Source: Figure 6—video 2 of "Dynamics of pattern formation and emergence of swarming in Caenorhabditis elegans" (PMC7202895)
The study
The authors put large numbers of C. elegans on bacterial lawns on agar plates, film them while controlling ambient oxygen, and compare strains that differ in oxygen response and lawns that differ in physical properties. They also model worm density and oxygen mathematically.

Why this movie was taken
It is part of the tests on pathogenic bacteria. Many npr-1 mutant worms, which differ from the laboratory strain N2 in oxygen preference, are filmed on a lawn of Pseudomonas aeruginosa PA14, a biofilm-forming pathogen. A companion movie shows N2. There is one greyscale panel with no fluorescent marker; worms appear dark on a paler background. The left label gives ambient oxygen (1% in the first usable frame, 21% in the last); the right label is a clock, apparently h:min:s, running from 00:40:01 to 01:59:50. Distinct frames are about 10 s apart, estimated from the clock. No scale bar is visible. The strain is known from the caption, not from the frames.

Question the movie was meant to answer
How do npr-1 worms at high density distribute themselves on and around a PA14 lawn, and does this depend on ambient oxygen and time?

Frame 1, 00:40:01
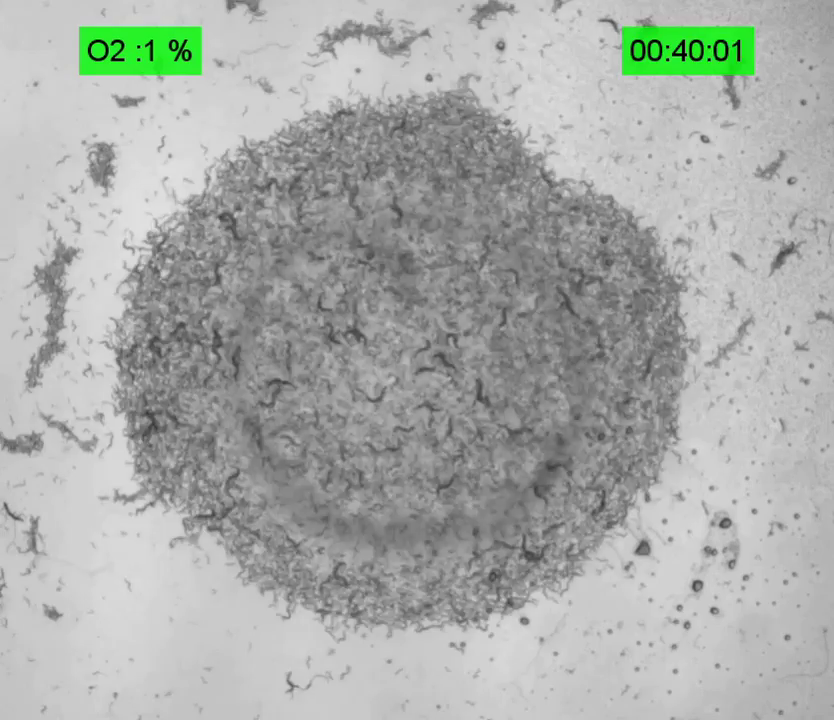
The system is a dense *C. elegans* population feeding on a living, oxygen-consuming lawn of PA14. Bacterial and worm respiration lower oxygen locally while diffusion from the air replenishes it, so ambient oxygen and crowding together set what each worm senses. In other work, the URX, AQR and PQR neurons detect rising oxygen through the soluble guanylate cyclase GCY-35/GCY-36, URX tonically drives the RMG interneurons, and NPR-1 damps the response; knocking out npr-1 restores strong reactions to 21% oxygen (PMC4440410). Such mutants gather where oxygen is lower, typically in clumps and at the thick lawn border. PA14 adds biofilm and toxicity, which can drive worms off food over hours, although npr-1 mutants are poor at this avoidance (PMC5386862). The experiment asks how these influences distribute the worms as ambient oxygen changes.

At 1%, the high-oxygen drive to aggregate should be weak, and the worms indeed cover an inner disc and a broad zone around it without collapsing into one cluster. A smooth, darker band with few clearly outlined worms follows part of the disc border, probably the thick rim of the PA14 lawn. The population is mixed in size: most worms are small and pale, and a few large ones stand out dark. Worms in the disc also look blurred, so some may lie within bacterial material. Outside, compact off-lawn clumps remain, perhaps from earlier, higher oxygen. Mass lawn avoidance is not evident. One frame cannot show whether this distribution is stable.

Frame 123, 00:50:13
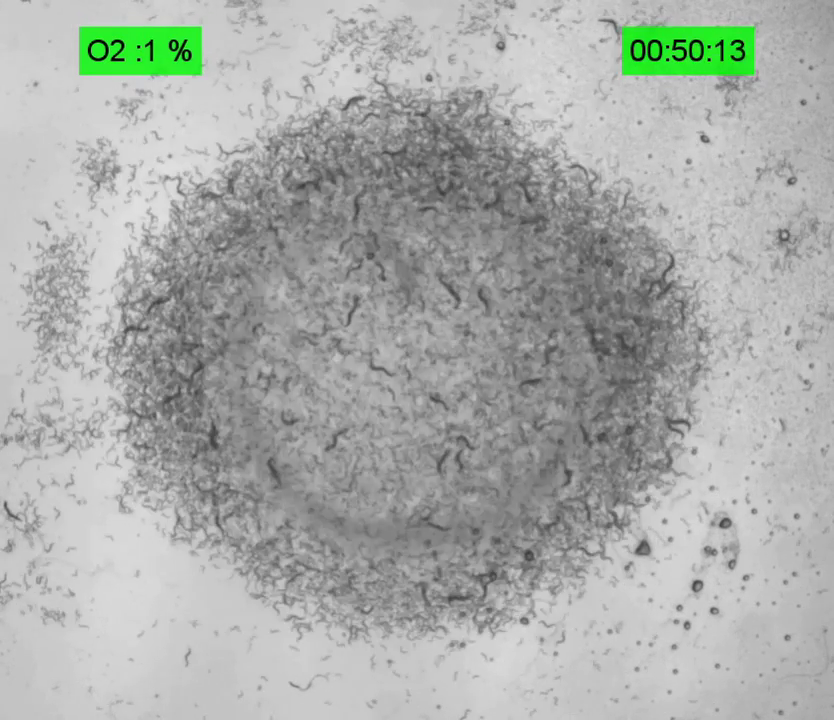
The population disperses and shifts outward at 1% oxygen. The compact clumps outside break up into open groups of separate animals. The disc empties while the surrounding zone fills: between about 00:43 and 00:47 the outer zone's densely covered fraction rises by nearly half, and by 00:50 that of the disc has fallen by more than half. The outer edge, tight at first, frays from about 00:45 as worms spread slightly beyond it. The worms keep crawling throughout.

In other work, feeding worms given about 1% oxygen turn and then run persistently, an escape response with a circuit partly separate from that for 21% (PMC9249223). Escape from hypoxia therefore probably drives both changes: a clump's respiration makes its interior worse than the surroundings, and the disc, with the thicker bacteria, should be poorer in oxygen than its margin. PA14 aversion could push worms outward too, but does not easily explain why clumps off the lawn dissolve, and most worms stay near the food. Sinking into biofilm might also hide some central animals.

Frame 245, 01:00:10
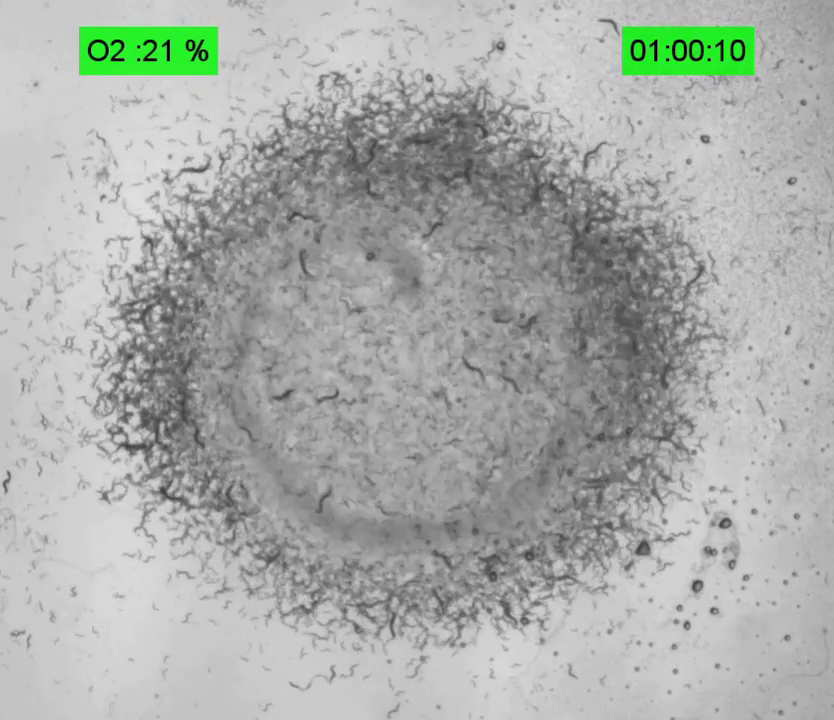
The return to 21% oxygen switches aggregation back on. Until 00:59, still at 1%, the off-lawn groups finish dissolving into single worms, the outer margin keeps fraying and the centre goes on thinning. The oxygen label changes between 00:59:02 and 00:59:20. For roughly the first half minute the worms still crawl as a fine mesh; then movement starts to fall, and by 01:00:10, some 50–70 s after the switch, worms in the outer zone have pulled together into thick strands and small knots with gaps between, most clearly on one flank.

The delay of tens of seconds fits acute sensing plus the time for the gas to exchange and for worms to meet. High oxygen probably activates URX through GCY-35/36, and without NPR-1 the RMG circuit drives the worms to move until they meet neighbours, whose respiration lowers local oxygen. This supports the earlier view that the drive to aggregate was weak at 1%. Clumping starts where density is already high, while sparse worms off the lawn remain apart, perhaps because contacts there are rare. Central thinning began before the switch, so it cannot be credited to 21%. PA14 toxicity would hardly act this abruptly.

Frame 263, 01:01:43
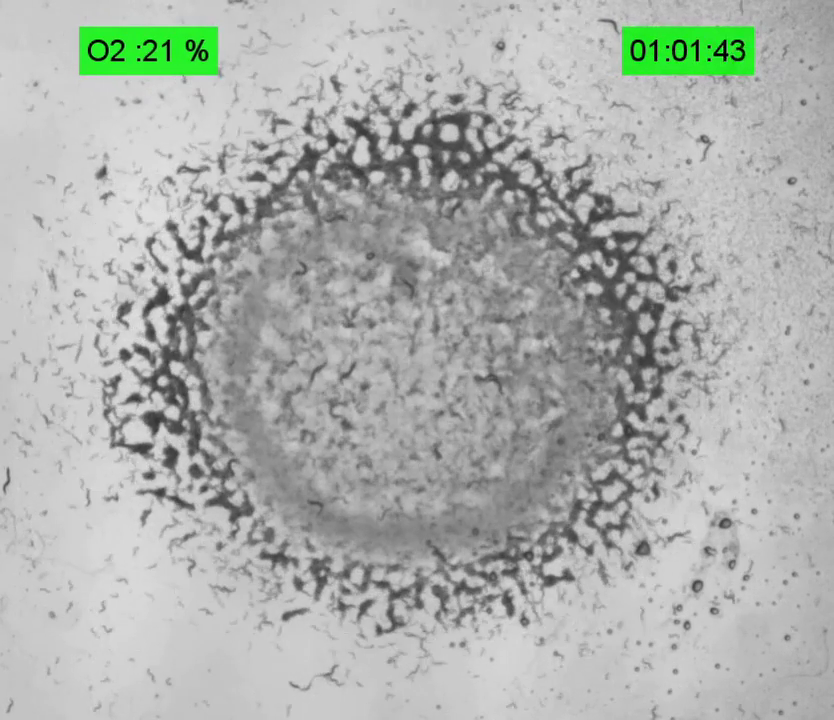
At 21% oxygen the npr-1 worms organise into a connected aggregate around the lawn. Within about 45 s the fine mesh condenses into dark cords and knots of many bodies, leaving cleared pores; it then changes more slowly, as cords thicken and neighbouring pores enlarge. Where worms are most crowded they form a continuous net with rounded holes, while the thinner stretches yield short strands and separate clumps.

This dependence on density suggests local self-amplification: high oxygen probably keeps isolated worms moving fast, while worms entering a group meet oxygen lowered by its respiration, slow down and stay, drawing oxygen down further. Contact attraction could add to this.

The aggregate stays in the outer zone, with no mass move inward or off the lawn. The faint central texture becomes patchier, so worms there may also be grouping within the bacterial layer, though their outlines are unclear. Off-lawn worms remain mostly single, supporting the idea that sparse animals rarely meet.

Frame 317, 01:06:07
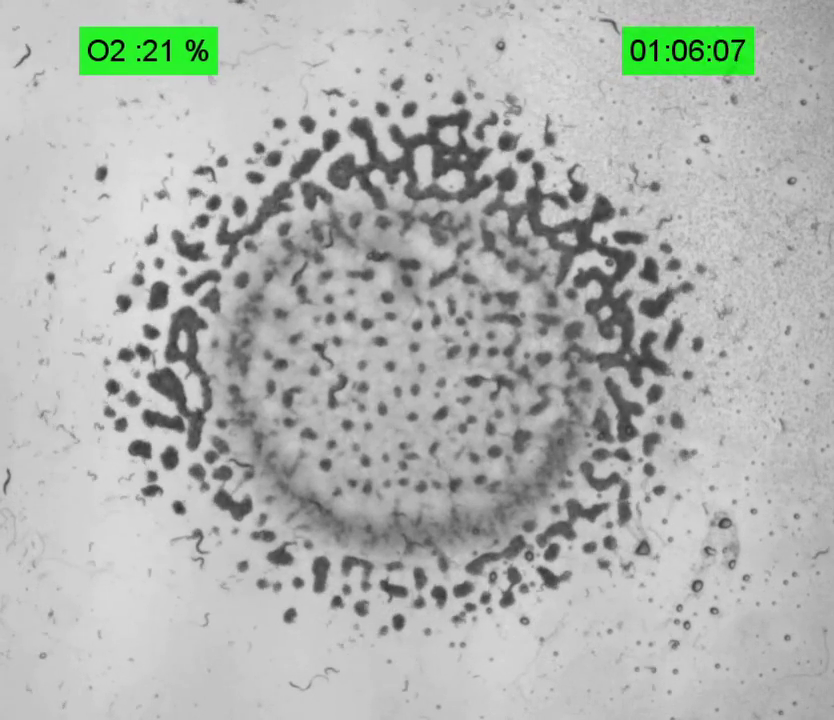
At 21% oxygen, aggregation spreads to the whole lawn, and local worm density appears to set its form. The crowded outer zone keeps a thick-corded network, which slowly breaks and merges. The sparser fringe contracts into separate rounded clumps, while the centre resolves into nearly 90 small, evenly spaced ones. Most clumps are in place by about 01:03:46; afterwards they mainly round up and sharpen.

The regular spacing supports self-amplification: each clump probably recruits nearby worms and empties its surroundings, limiting new clumps there. Nets at high density and spots at low density resemble known density-dependent pattern-forming instabilities. Once animals pause in low-oxygen interiors, exchange between clumps may fall, explaining the slowdown.

Worms also begin to gather on the disc border: from about 01:03 dark filaments of worms appear within the smooth band there, which had changed little since the switch. The disc lags the outer zone, perhaps because of lower density or because bacterial oxygen consumption and biofilm slow movement. Its spots confirm the suspected hidden grouping. Near-lawn stragglers now largely join clumps, so the earlier claim that off-lawn worms stay single holds mainly farther out.

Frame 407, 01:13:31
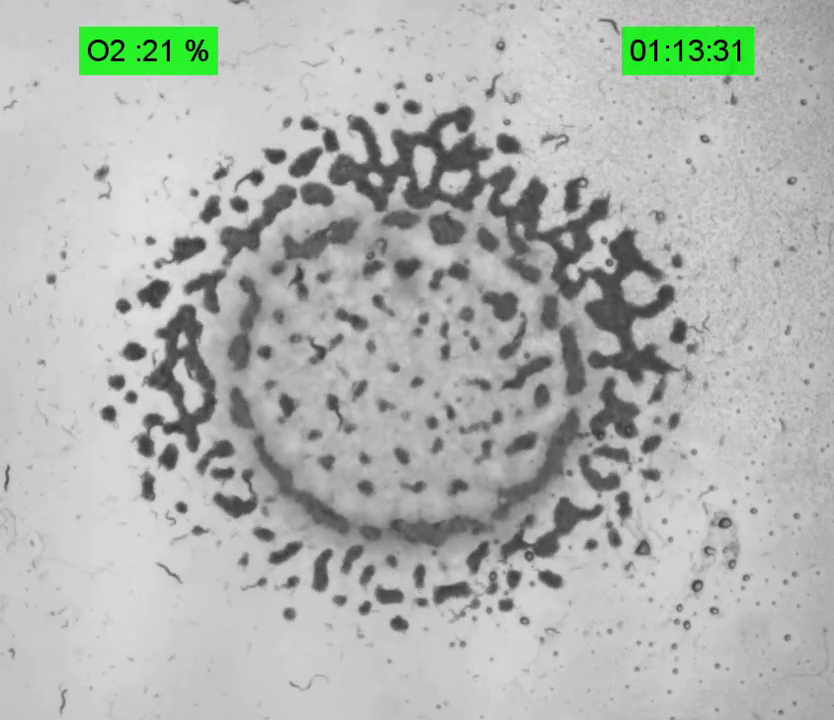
The aggregates are now coarsening at 21% oxygen. In the centre, the many clumps give way to roughly half as many, larger and less rounded ones whose spacing widens but stays even. In the outer net small pores close while cords thicken, and fringe clumps become fewer. Larger groups probably hold lower oxygen and lose fewer worms, so they grow as small ones merge or dissolve. This corrects my suggestion that exchange falls away: clumps keep trading or merging worms, and each still seems to empty its own surroundings.

The slower change is on the border of the central disc. The worms that had begun to collect in its diffuse band draw together from about 01:09 into a sharp ring, nearly continuous along one side and segmented elsewhere, with a paler gap between it and the outer net. The ring forms exactly where a smooth band was visible before any clumping, so that band is probably the thick rim of the original PA14 lawn, a property that would consume more oxygen and hold worms. Biofilm could explain the delay. The outer net may stand on thinner, spread bacteria, but no marker reports them. The population shows no mass departure.

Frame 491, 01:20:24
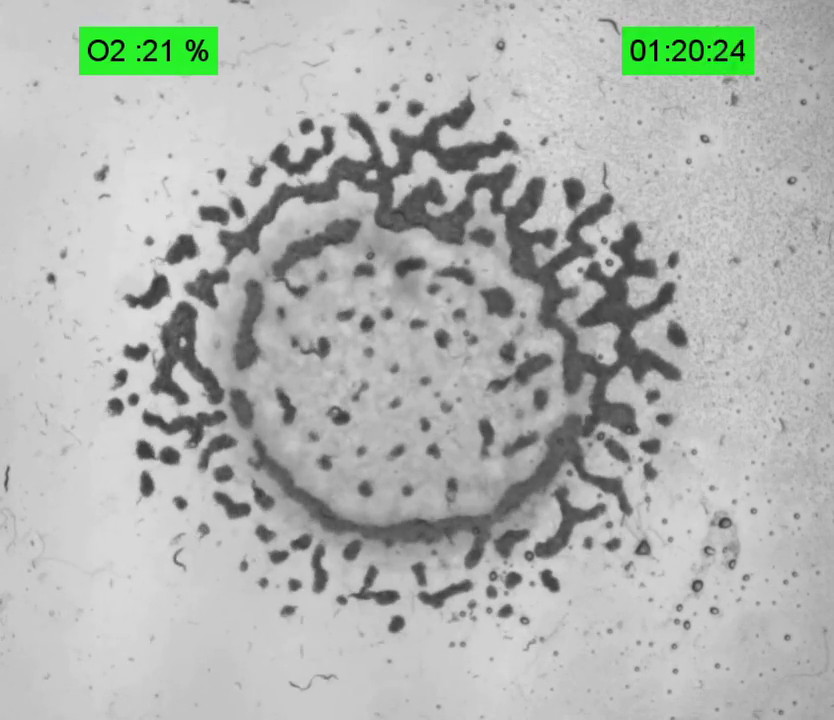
At a steady 21% oxygen, the npr-1 aggregates keep coarsening and increasingly consolidate on the border of the central disc. Ring segments fuse into an almost unbroken band along one side. On the most crowded flank, separate border clumps join the outer net from about 01:15 to 01:17, closing much of the pale gap, and then thicken into a solid edge. Across the disc, two long ring segments and a short one remain apart from the outer aggregates; outside the upper long one these fuse into a parallel cord.

As the border fills, the net outside it opens: cords break, closed pores become bays, and the remaining branches often point outward from the disc. Central clumps become fewer while some large ones persist. Worms probably leave small or thin groups, where oxygen stays higher, and are retained in bulky groups, especially over a border that may hold thicker, more respiring bacteria. Contact attraction could produce similar merging.

Fringe clumps still surround the lawn, so PA14 has not yet triggered mass departure.

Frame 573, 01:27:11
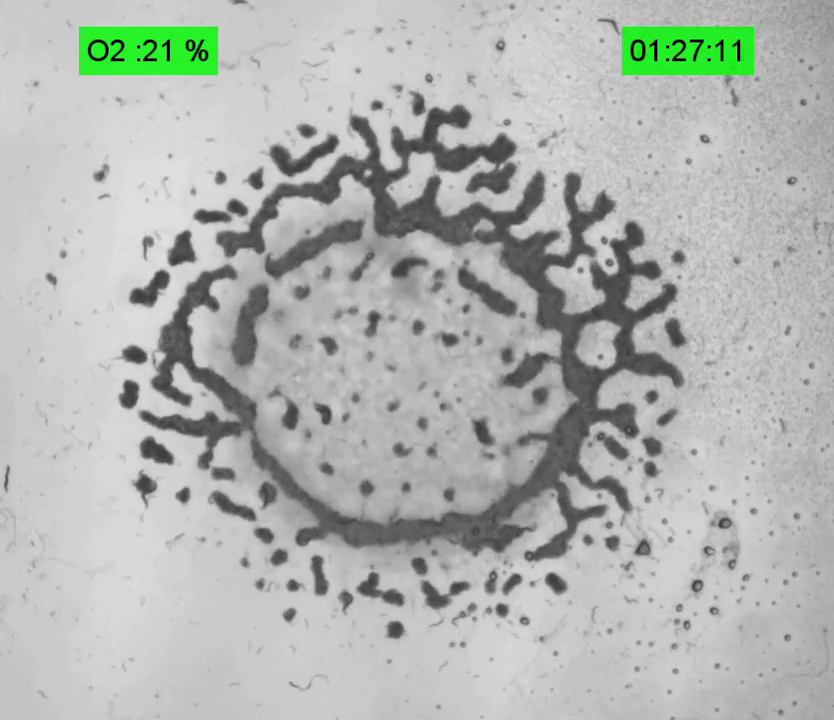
At constant 21% oxygen, the npr-1 aggregates keep coarsening, and the border aggregate now grows by absorbing its neighbours. From about 01:22 to 01:24, the left-hand outer cord joins the border band, taking in a small ring segment, while gaps close on the crowded flank. The band along the lower border thickens as adjacent fringe clumps fuse with it. Inside the disc, neighbouring clumps merge into a bar parallel to the border by about 01:26, and many small clumps persist.

Single worms appear between central clumps, so traffic between groups probably contributes, alongside direct contact. Respiration in bulky groups probably keeps oxygen low enough to retain arrivals.

The two older ring segments stay separate inside the linked outer cord, so border position alone does not decide which aggregate wins; existing connections and local density probably matter too. I overstated the opening of the net: one bay on the crowded flank closes into a persistent rounded pore. Mass lawn departure is still absent.

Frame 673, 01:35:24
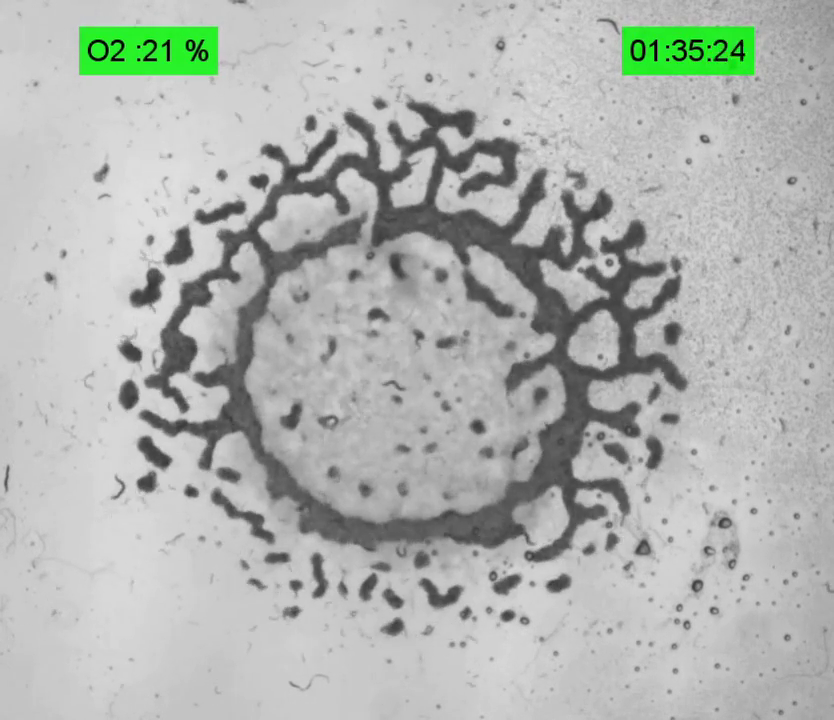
The npr-1 population has now nearly completed a closed ring on the disc border, and the border is winning over the outer cord. Between about 01:29 and 01:31 the two isolated ring segments fuse, and a strand from the outer net reaches the border at their junction at the same time, so worms from outside may help bridge the gap. By about 01:33 their arc joins the band below; the outer cord then loses its own link to that band and leaves a short stub. This weakens my claim that existing connections could outweigh border position: the border segments were slower but prevailed. Worms are probably retained there by thicker, respiring bacteria, with the growing band drawing in neighbours. One narrow gap persists at the upper border, perhaps a local flaw in the lawn.

Inside the disc, one clump loosens into single crawling worms from about 01:32, direct support for loss from small groups. A larger bar instead gains a thin bridge to the border. Outside, some branches form new links, so the net is still remodelling, without mass departure.

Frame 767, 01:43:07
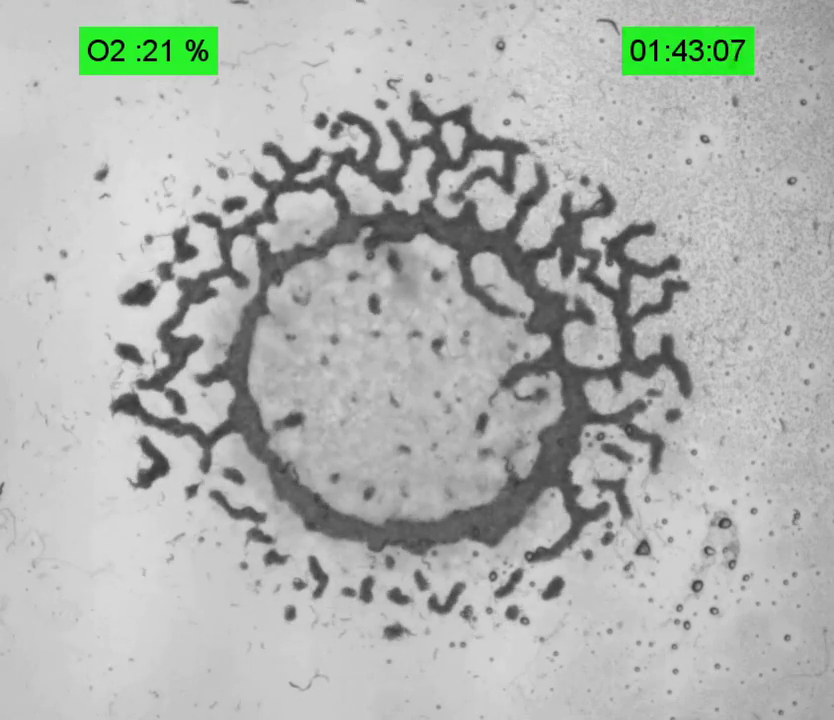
The npr-1 worms close the border ring while 21% oxygen holds. A branch of the outer net grows toward the last gap and lands beside it as worms bridge the gap's outer side, between about 01:38:17 and 01:38:48; a shallow notch on the inner side fills over the next few minutes. The gap was therefore not a lasting flaw in the lawn, as I suggested. The ring also thickens slightly while clumps inside the disc lose worms, so part of its gain probably comes from within. Its continuity supports the idea that the border retains worms, probably because thick bacteria and dense worm respiration keep oxygen low there.

The outer net keeps rewiring. The rounded pore I called persistent opens outward around 01:39–01:41 as its upper cord breaks, leaving a stub on the border, and the bulky knot on the opposite flank thins into branches. Even large groups off the border therefore lose or redistribute worms, so bulk alone does not ensure retention.

Inside the disc, the attached bar lengthens until it nearly encloses an oval space with the border, while smaller clumps exchange or shed single worms. Fringe clumps remain, without mass departure; PA14 avoidance is still not evident.

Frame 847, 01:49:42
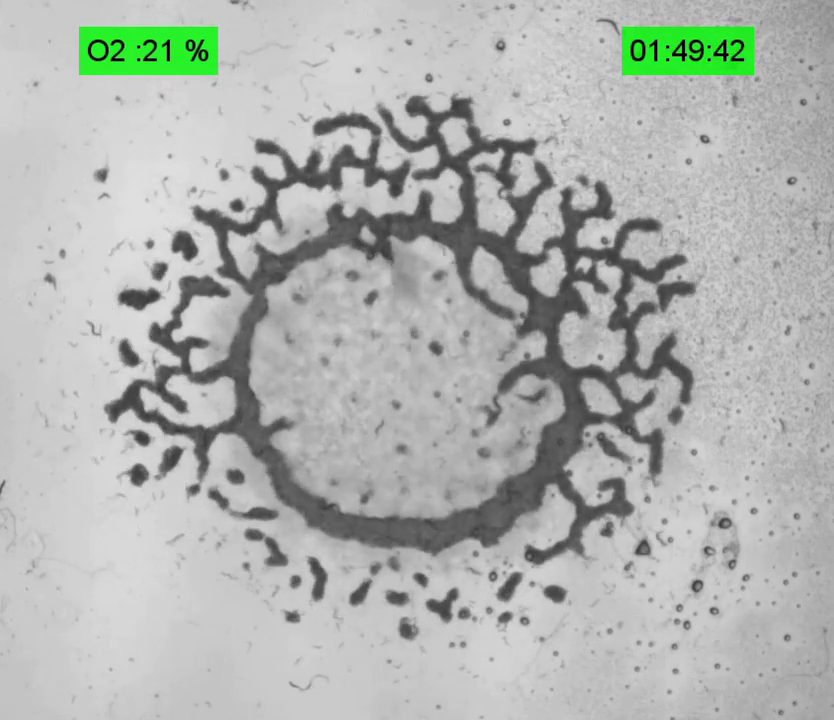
The npr-1 population keeps its closed border ring at 21% oxygen, but the ring has stopped thickening, while worms around it continually change partners, so the pattern is stable overall but dynamically maintained. Clumps just inside the ring are drawn in: one becomes a short spur by about 01:45, and others fuse with the upper border by 01:47, enclosing a small pore.

On the upper-left flank, an outer cord joins the ring by 01:46, and its link to the neighbouring cord thins and breaks by about 01:48; that neighbour later attaches to a border spur. Near the top, another bridge forms while an older one breaks by 01:49:42. Worm traffic and contact probably extend the branches, while departures thin and sever exposed necks.

A fringe clump on the left visibly frays around 01:47:32, then reappears as compact pieces, so worms can leave a group and regroup within minutes. Retention is probably strongest where bacterial and worm respiration combine; since clumps still join without widening the ring, its gains and losses probably now balance. Many small clumps still persist in the centre, and there is no mass departure from PA14.

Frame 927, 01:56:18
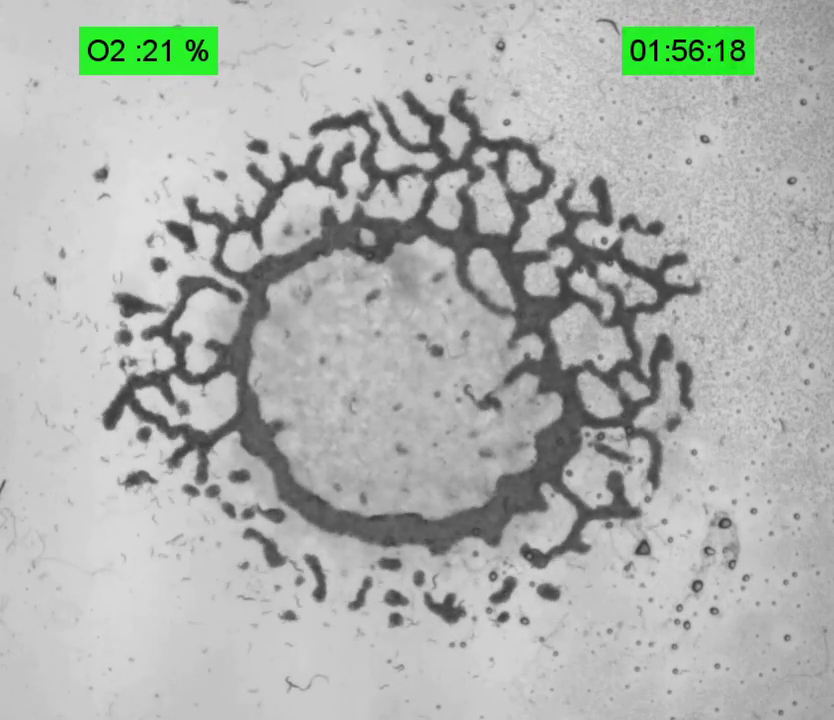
The npr-1 worms hold the closed border ring at constant 21% oxygen, with turnover at its edges but no growth: groups join it, yet it becomes no thicker, so worms probably leave about as fast as they arrive. On the left flank, an outer side branch reaches toward the ring by 01:53, its tip separates over the next minute, and by 01:56:18 there is a fused spur on the ring where it was heading. Inside the disc, the left spur shortens to a stub, and the curved arm on the opposite side breaks, leaving a short stem and a loose group of separate worms.

The outer net gains and loses connections: near the top, a ring spur links to an outer cord as that cord's neighbour breaks away, and a branch closes into a new rounded pore. Its branches grow longer and thinner while covering about the same area, so the net is redistributing worms rather than draining into the ring. It is not simply opening, as an earlier note implied; worm traffic probably lets it relink wherever tips meet. Left fringe clumps fray again, consistent with weaker retention where groups are small and oxygen probably higher. Central clumps persist, and mass departure from PA14 remains absent.

